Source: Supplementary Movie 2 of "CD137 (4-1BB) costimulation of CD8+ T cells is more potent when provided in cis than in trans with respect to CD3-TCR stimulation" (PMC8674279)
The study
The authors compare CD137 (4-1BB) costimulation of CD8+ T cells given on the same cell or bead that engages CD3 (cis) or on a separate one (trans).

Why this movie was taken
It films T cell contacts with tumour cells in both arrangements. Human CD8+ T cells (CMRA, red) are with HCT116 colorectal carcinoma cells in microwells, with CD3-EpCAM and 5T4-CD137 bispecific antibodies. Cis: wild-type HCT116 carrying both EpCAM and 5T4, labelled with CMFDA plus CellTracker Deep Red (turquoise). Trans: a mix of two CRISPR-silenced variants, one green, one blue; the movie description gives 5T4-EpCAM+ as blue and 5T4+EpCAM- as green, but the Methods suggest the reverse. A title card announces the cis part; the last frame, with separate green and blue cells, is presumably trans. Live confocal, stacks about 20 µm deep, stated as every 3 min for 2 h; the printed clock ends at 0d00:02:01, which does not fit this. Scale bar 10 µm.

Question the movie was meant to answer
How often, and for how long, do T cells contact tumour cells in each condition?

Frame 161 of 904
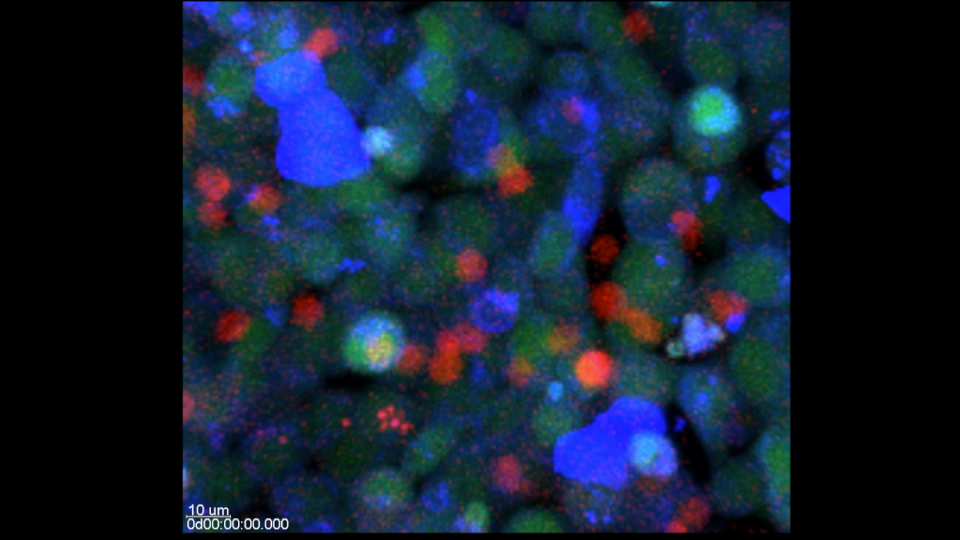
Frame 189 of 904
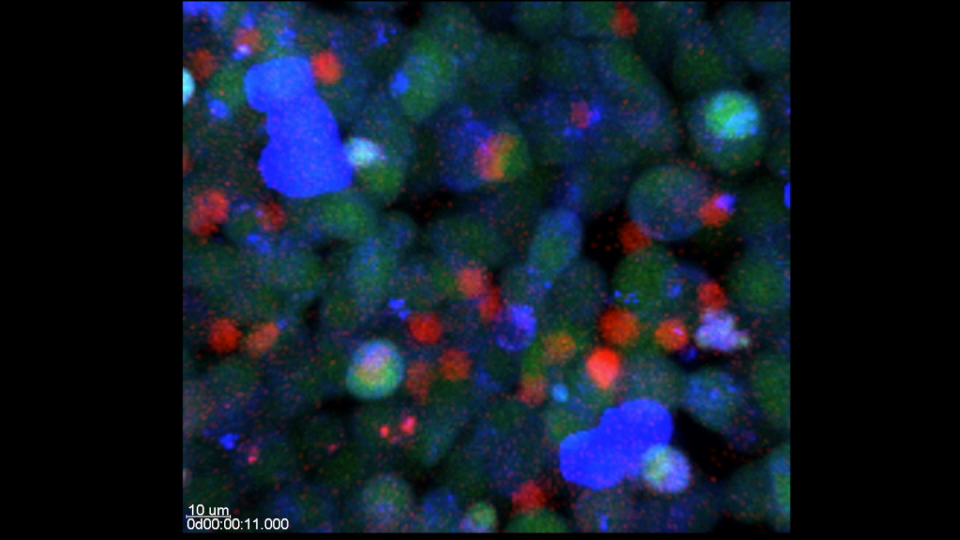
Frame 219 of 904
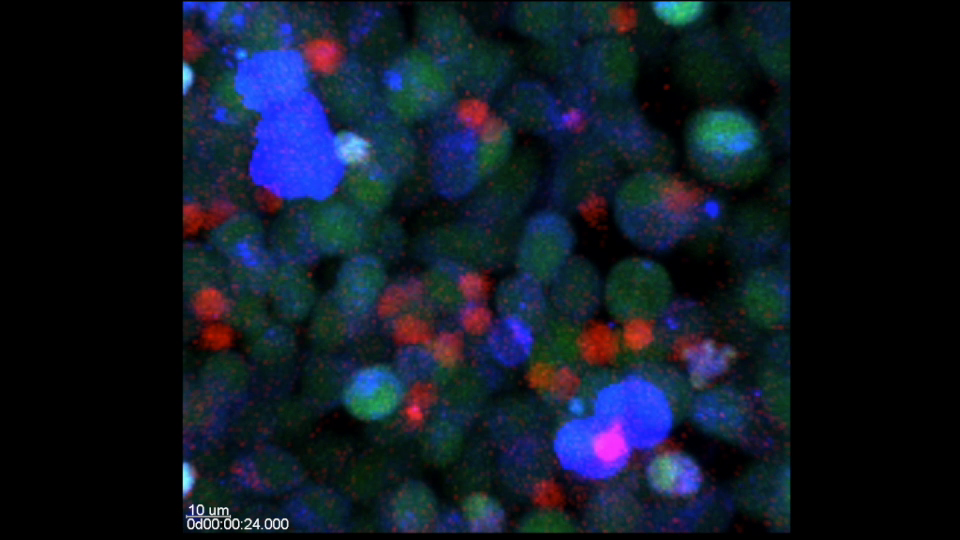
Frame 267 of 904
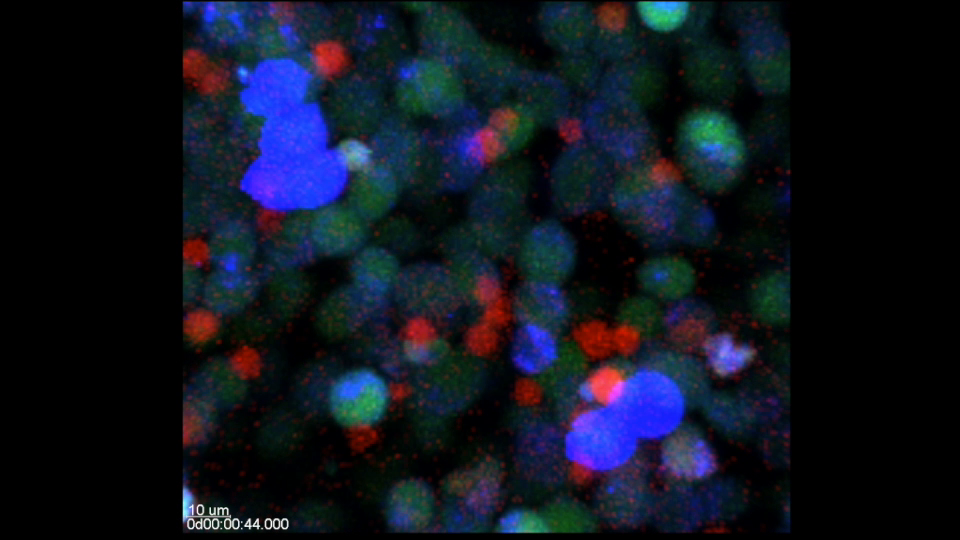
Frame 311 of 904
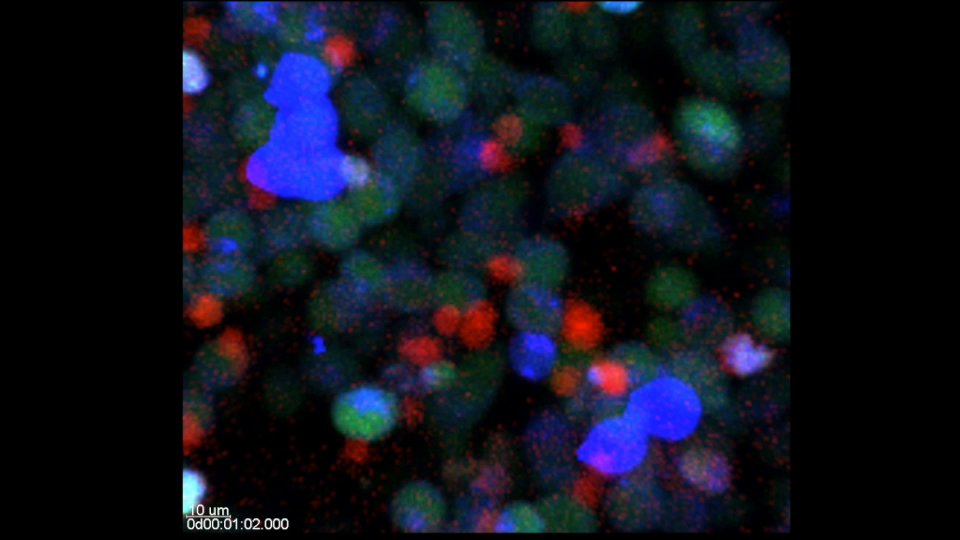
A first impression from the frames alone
The cell that finally loses dye was visited by T cells much earlier: a candidate for additive or delayed damage. A CMRA-labelled T cell overlaps this carcinoma cell at about frames 161-189 and moves to its margin around 206-219. CMRA-positive bodies lie near it again later, and a T cell is against it as it dims and shrinks (about 412-449). The summary only said an earlier visitor could not be excluded; one is visible. In other solid-tumour cultures, sublethal hits from successive cytotoxic T cells add up (PMC8410835). The link here is inference: projected overlap can mimic contact, and the layer fades in general.

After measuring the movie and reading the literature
Early T cell visit to a late-fading cell
One tumour cell that dimmed and shrank late in the film had been overlapped by a T cell at the start, but other tumour cells overlapped early did not lose more dye than those left alone, so the film gives no sign that the early visit helped to kill it.

Two tests the claim needs cannot be run on this movie: the depth of each contact and a reporter of sublethal damage. The one that can be run, whether carcinoma cells overlapped early by T cells later lose more dye, came out against it.

The early visit is seen. For about twenty images a CMRA-labelled body of T cell size lies inside the outline of one rounded, dye-bright HCT116 cell, then slides off at frames 207-213. A second red body is at the lower margin from about 219 and leaves around 321-341. A third approaches from the upper right and overlaps from 429. So there are at least three visitors, not one early and one late.

The late loss is also seen. Green falls about 10% per image at 423-435, against 1% in the median of the other tracks; the second dye falls too and the radius drops from 26 to 22 px. One dim track was steeper. A focus step at frame 421 shows that the cell lies at another depth from most of the layer, but its loss continues after the layer recovers; partial exit from the stack is weakened, not excluded. Steep loss starts just before the last T cell overlaps in projection.

Nothing links the first visit to this end. Of 41 cis cells followed, 9 were overlapped early, this one included. The other 8 kept a median 0.42 of their green and the 28 not overlapped kept 0.41; steep loss was seen in 0 of 8 and 4 of 28. A late loss of half or more did occur in 1 of the 8 and 0 of the 28, a single dim unchecked track. Time near T cells did not predict dye loss in 40 tracks. Neighbouring cells fade with no T cell against them. After the visitor leaves, this cell's green recovers and stays near 100 until 393. An earlier version of this comparison failed on the known case and was discarded. Bright matched cells were too few for a clean test.

The source paper shows the visitor: Supplementary Fig. 6a numbers it '4' over this cell at clock 0 and away in every later panel, so the last T cell is another one. It counts contacts per T cell, and the passages and figures opened do not discuss the target.

Additive killing is established with proper reporters in PMC8410835, with a damage half-life near 57 min; the gap here is about 85-90 min if images are 1 min apart. What remains is one untested instance. Observation confirmed, interpretation not supported though not excluded, low interest.

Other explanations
(a) The last T cell alone kills it, about 20%. For: near from about 361, overlapping from 429. Against: extra loss starts near 399 and steep loss by 425, with a 9-18 px projected gap; it may come to a dying cell. (b) Partial exit from the 20 µm stack, about 13%. For: at 421 the layer median drops to 0.90 while this cell rises to 1.11, reversed at 423, so it sits at another depth; its radius falls and its edge softens slightly by 417 (0.060 to 0.047 of peak) before recovering. Against: the layer then changes by 0.98-1.00 per image while this cell keeps falling at 0.85-0.98. (c) Additive or delayed damage including the early visitor, about 5%. For: three CMRA+ bodies in sequence; by the authors' labels the first (T cell 4) is elsewhere at clock 30, 60, 90 and 120, so it is not the last one. Against: the 8-versus-28 comparison; time near T cells did not predict loss in 40 tracks, rho +0.29, p=0.07, in the direction of less loss; no lasting drop after the visit; about 85-90 images from its exit to steep loss, longer than the 56.7 min damage half-life in PMC8410835 if one image is 1 min. Intermediate visitors shorten the gap, so the first visit cannot be isolated. (d) Remaining 2%: other, including bleaching, which fits the slow field-wide fading but not the late break. Apart from these, overlap by projection alone remains possible for every contact.

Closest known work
Nearest: PMC8410835 (opened, passages): serial sublethal CTL hits add up in solid tumour cells, shown with calcium, NLS-GFP and 53BP1 reporters and perforin-null T cells; damage half-life 56.7 min; >86% of apoptoses in vivo followed several contacts. Same: several T cells in turn near one carcinoma cell before loss. Differs: one cell, no reporter, no depth, bispecific-redirected human T cells. Left as new: nothing shown; only an untested instance. PMC7386628 (opened, passages): hit parameters are not identifiable from numbers killed alone and need contact times of killed and surviving targets. PMC7793284 (search opening only): more contacts, higher death probability in infected cells. PMC8674279 (source, opened): displays the early visitor in Supplementary Fig. 6a.

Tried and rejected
A first early-overlap test failed its own positive control: it scored this cell 0.33 instead of 0.95 because its track ran 8-13 px off centre. It was replaced by a wider disc that recovers this cell; its p=0.85 is not used. Brightness match: only 6 other cells start at green 80 or more; 5 had little or no early overlap (0-0.11) and 1 a partial one (track 0, 0.16-0.26). Their retained green ran 0.23-0.69 (this cell 0.35), none with a slope as steep. The best match, track 3, kept 0.23, losing more overall but gradually; a T cell touched its margin about 225-309, so it is not clean. Fading without contact occurs: the neighbouring cells near tracks 46 and 14 fade with no T cell against them in the frames viewed, and so does dim track 18. Track 45 (starting green 35) was not checked by eye and may be a tracking slip. Late loss of 0.5 or more: 1 of 8 early-overlapped cells (track 58, dim, unchecked), 1 of 4 intermediate, 0 of 28 not overlapped; two dim cells at most favour the claim. Earlier, 3 of 49 other tracks matched this cell's late loss: 36, 52, 58; 36 and 52 were already nearly dark. Track 7's loss is false; it left the field. Drift mostly <1 px. Pixel identity of the first visitor is ambiguous at 215-219; the authors' labels settle it.

